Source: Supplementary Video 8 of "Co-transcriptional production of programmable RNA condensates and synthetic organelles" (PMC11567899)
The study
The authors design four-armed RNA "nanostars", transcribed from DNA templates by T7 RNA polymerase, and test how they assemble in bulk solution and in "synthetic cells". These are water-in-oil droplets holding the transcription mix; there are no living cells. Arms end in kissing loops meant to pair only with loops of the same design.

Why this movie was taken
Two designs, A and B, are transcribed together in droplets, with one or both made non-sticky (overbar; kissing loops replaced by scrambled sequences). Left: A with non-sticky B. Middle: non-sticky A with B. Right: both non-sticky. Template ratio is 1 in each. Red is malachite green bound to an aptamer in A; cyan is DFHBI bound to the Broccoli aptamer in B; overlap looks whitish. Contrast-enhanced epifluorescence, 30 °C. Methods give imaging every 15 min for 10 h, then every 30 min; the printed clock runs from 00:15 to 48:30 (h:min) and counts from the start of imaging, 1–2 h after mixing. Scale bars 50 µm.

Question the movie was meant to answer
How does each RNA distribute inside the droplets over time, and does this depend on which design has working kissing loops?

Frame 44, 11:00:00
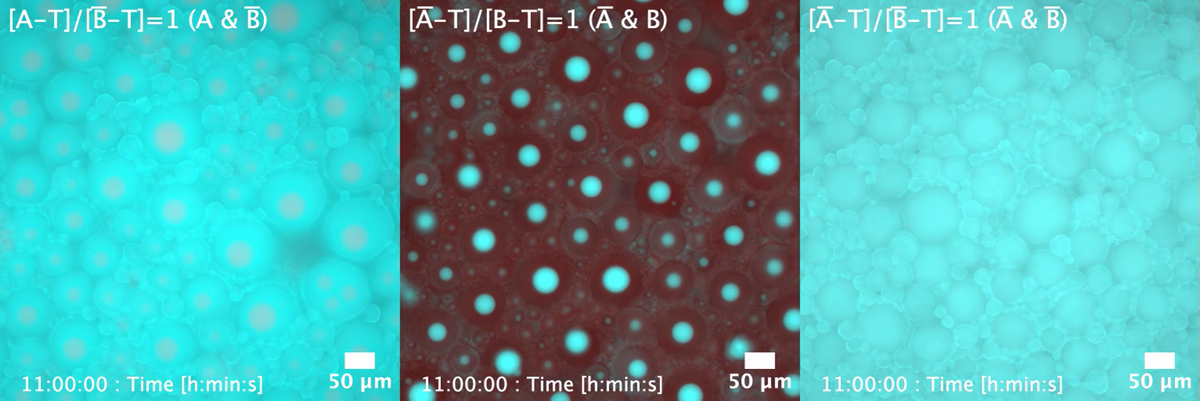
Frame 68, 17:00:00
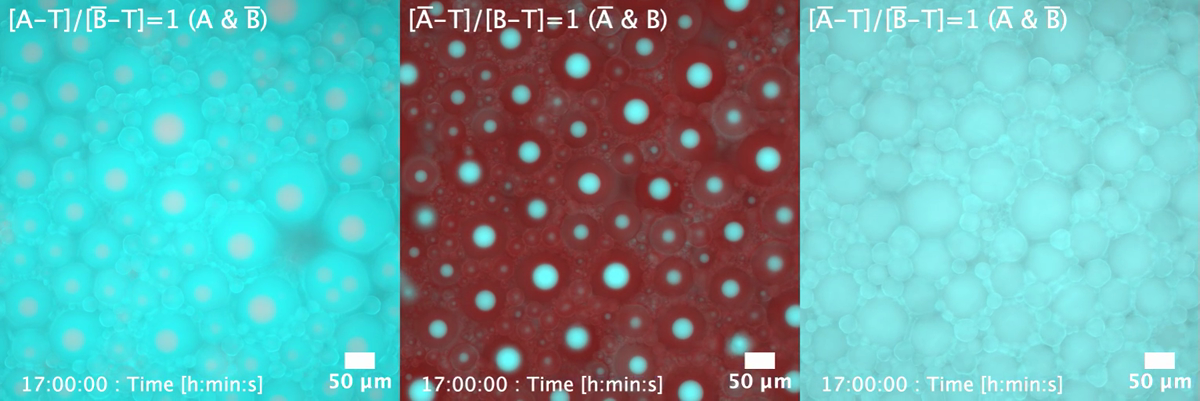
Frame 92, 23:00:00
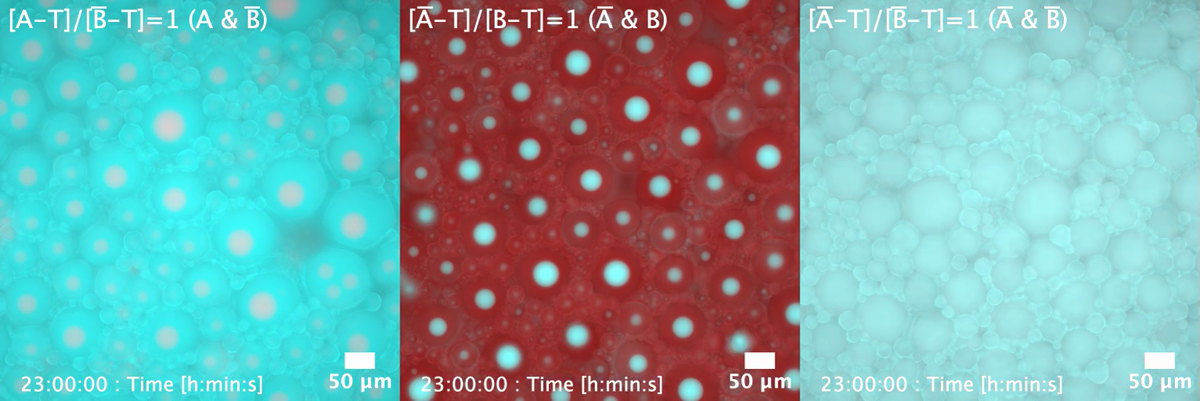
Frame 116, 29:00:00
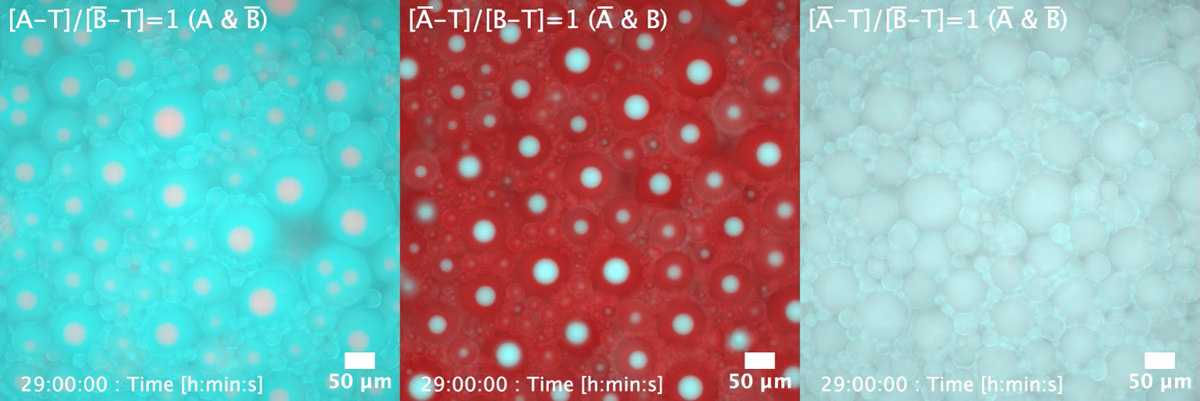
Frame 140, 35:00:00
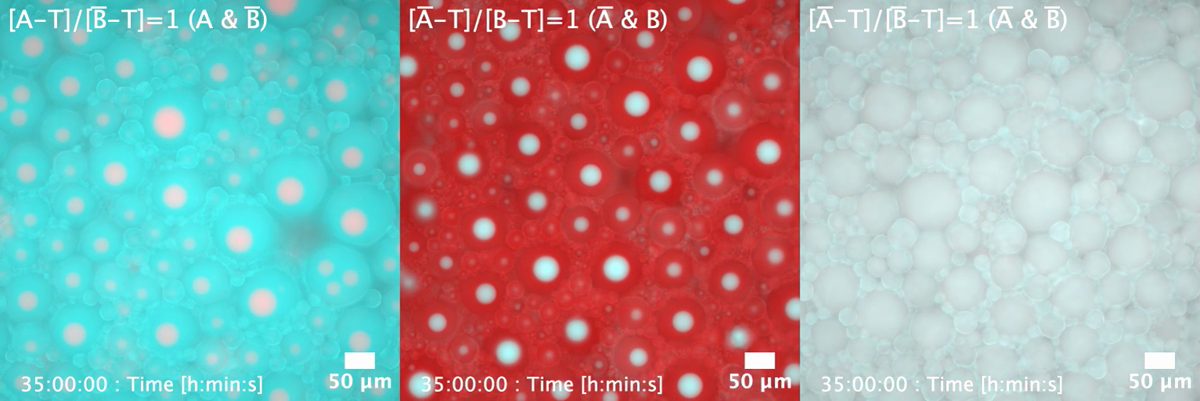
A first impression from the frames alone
The non-sticky partner's dip is much shallower than simple full exclusion would predict. Seen: large B condensates span roughly 40–45% of the apparent width of their droplets. The earlier measurements put non-sticky A only about 5% lower over them, and non-sticky B about 5–7% lower over A condensates, steady for more than a day. Inference: if epifluorescence simply summed the column through a spherical droplet, complete exclusion from a condensate that size should give a dip of tens of percent. The shortfall could come from out-of-focus haze, stacked droplets or channel bleed-through. It could also mean the porous network admits a substantial, constant amount of non-sticky stars. Constancy argues against slow entry but fits fast partial partitioning.

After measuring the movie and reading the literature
Shallow RNA dips over condensates are mostly haze
In a blur-prone microscope the non-sticky RNA looks only 5–10% dimmer over the RNA condensates, most likely because light from other depths fills in the dip; the paper's own optical sections show, by eye, that this RNA is strongly though perhaps not completely kept out.

The tests that would settle this could not be run: I had no raw confocal channels, no single-colour controls and no fitted optical model. The one tracer comparison was inconsistent. The conclusion rests on convergent but indirect evidence.

The movie asks whether RNA stars lacking working kissing loops stay out of condensates built by the other design. The first reader saw that they look only slightly dimmer there and wondered whether many get in.

The dip is real. At frame 44 it is positive in 15 of 15 large A condensates (median 8.0% for non-sticky B) and 16 of 16 large B condensates (median 7.2% for non-sticky A), and similar for the next 37 hours. A neutral ring gives 7–8% and 5–6%. Before that, non-sticky A shows no dip in 9 of 9 sampled frames. Compression, unknown black level and late saturation limit precision.

Haze is the most likely main cause. Where both RNAs are dispersed, local contrast between droplets and gaps is only about 10%; beside clear gaps in the left panel it is 19–22%. A void filling about 40% of a droplet's depth would therefore give a raw dip near 8–10%. In 3 of 5 left-panel droplets the normalised dip, 0.43–0.49, resembles full exclusion (0.36–0.49); the other two lacked a clear gap and overshot. Gap haze biases this ratio toward exclusion, so it shows compatibility, not proof. In bulk the dip recurs and generally deepens with condensate size.

Bleed-through is unlikely as the main cause: A's own signal doubles while the partner dip stays put, and the red dip scales with red signal.

The strongest evidence is the paper's confocal images of the same mixtures. In 4 of 4 images (S39 droplets, S22 bulk) partner colour is strongly reduced inside condensates by eye. Entry at 80–90% of outside, needed without haze, does not fit. Some colour remains in S22, more in small condensates; section thickness, crosstalk or genuine modest entry are all untested explanations. The reported mesh, about 15.7 nm, makes entry conceivable, while non-binding proteins are reported as excluded.

S38, the pristine version of this movie, was not seen beyond its caption.

So the observation stands, the reader's haze caveat is the best answer, and substantial entry is not needed. This is mainly an optical effect already largely answered by the supplement; residual partitioning of stars is unmeasured.

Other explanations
Probabilities for the main cause of the shallow dip:
- Partial entry large enough alone (inside about 80–90% or more of outside): 0.06. For: the raw dip; no confocal pixels measured. Against: all 4 confocal images by eye.
- Dye bleed-through or codec colour leakage: 0.05. Against: A's own red signal over condensates rises 119 to 253 while the non-sticky B dip stays 7.0–7.9%; the non-sticky A dip scales with its signal (-5.5 to -12.2 grey levels as the ring goes 93 to 242). For: a small red excess at B condensates in frames 4–20 (0.2–1.1 grey levels, 9 of 9 sampled frames). This indirect test is not a single-colour control.
- Other or display effects: 0.04. The stretch's unknown black level makes percentages uncertain; subtracting true signal as black would deepen, not flatten, a dip.

Not exclusive with haze: modest entry (roughly 10–40% of outside), 0.3. For: residual colour in S22 and a reported mesh of about 15.7 nm. Against: residual is stronger in small condensates, as section thickness would give.
Stacked or neighbouring droplets are counted as part of haze; not separable here.

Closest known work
PMC11567899 (source, opened) is nearest: S22 and S39 show the same RNA pairs with the partner depleted inside condensates. What differs: it gives no partition number for non-sticky stars in the passages read, though it quantifies non-bound proteins (xi<0.5). Left as new: only the unmeasured question of residual star entry.
PMC11289419 (companion paper, opened by keyword passages): orthogonal, non-mixing RNA condensates that recruit clients by aptamers; no non-sticky-star exclusion in the passages returned.
Abstracts only: PMC11997106 (client size and interaction set entry) and PMC7886194 (confocal rejects out-of-focus light).

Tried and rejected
Measurements against or not supporting the reading:
- Gap normalisation: 2 of 5 left-panel droplets gave 0.74–1.04, above the full-exclusion model; the 5 middle-panel droplets scattered 0.45–0.95 with an assumed radius. MG is reported to enter the oil, so middle-panel gaps are not clean zeros. Not used as partition estimates.
- Video 13: EYFP without aptamer, median dip about 1–3% (n=15–19, individual values -0.50 to +0.36); Alexa405-streptavidin 6% rising to about 21% (n=12–14), deeper than the star dips; Texas Red streptavidin negative, -8 to -13% (n=14–21), an apparent excess. Crosstalk, focus and black level are uncontrolled and designs differ. An excluded tracer does not reliably give the same 5% dip, so this test neither supports nor refutes haze.
- Early non-sticky A: no dip in 9 of 9 sampled frames, 4–20. Bulk non-sticky A: dip -3.1% at frame 10 (n=4), and size correlation only 0.11 at frame 22.
- A 3-D fit for partition coefficient was not completed; haze and partitioning are degenerate.

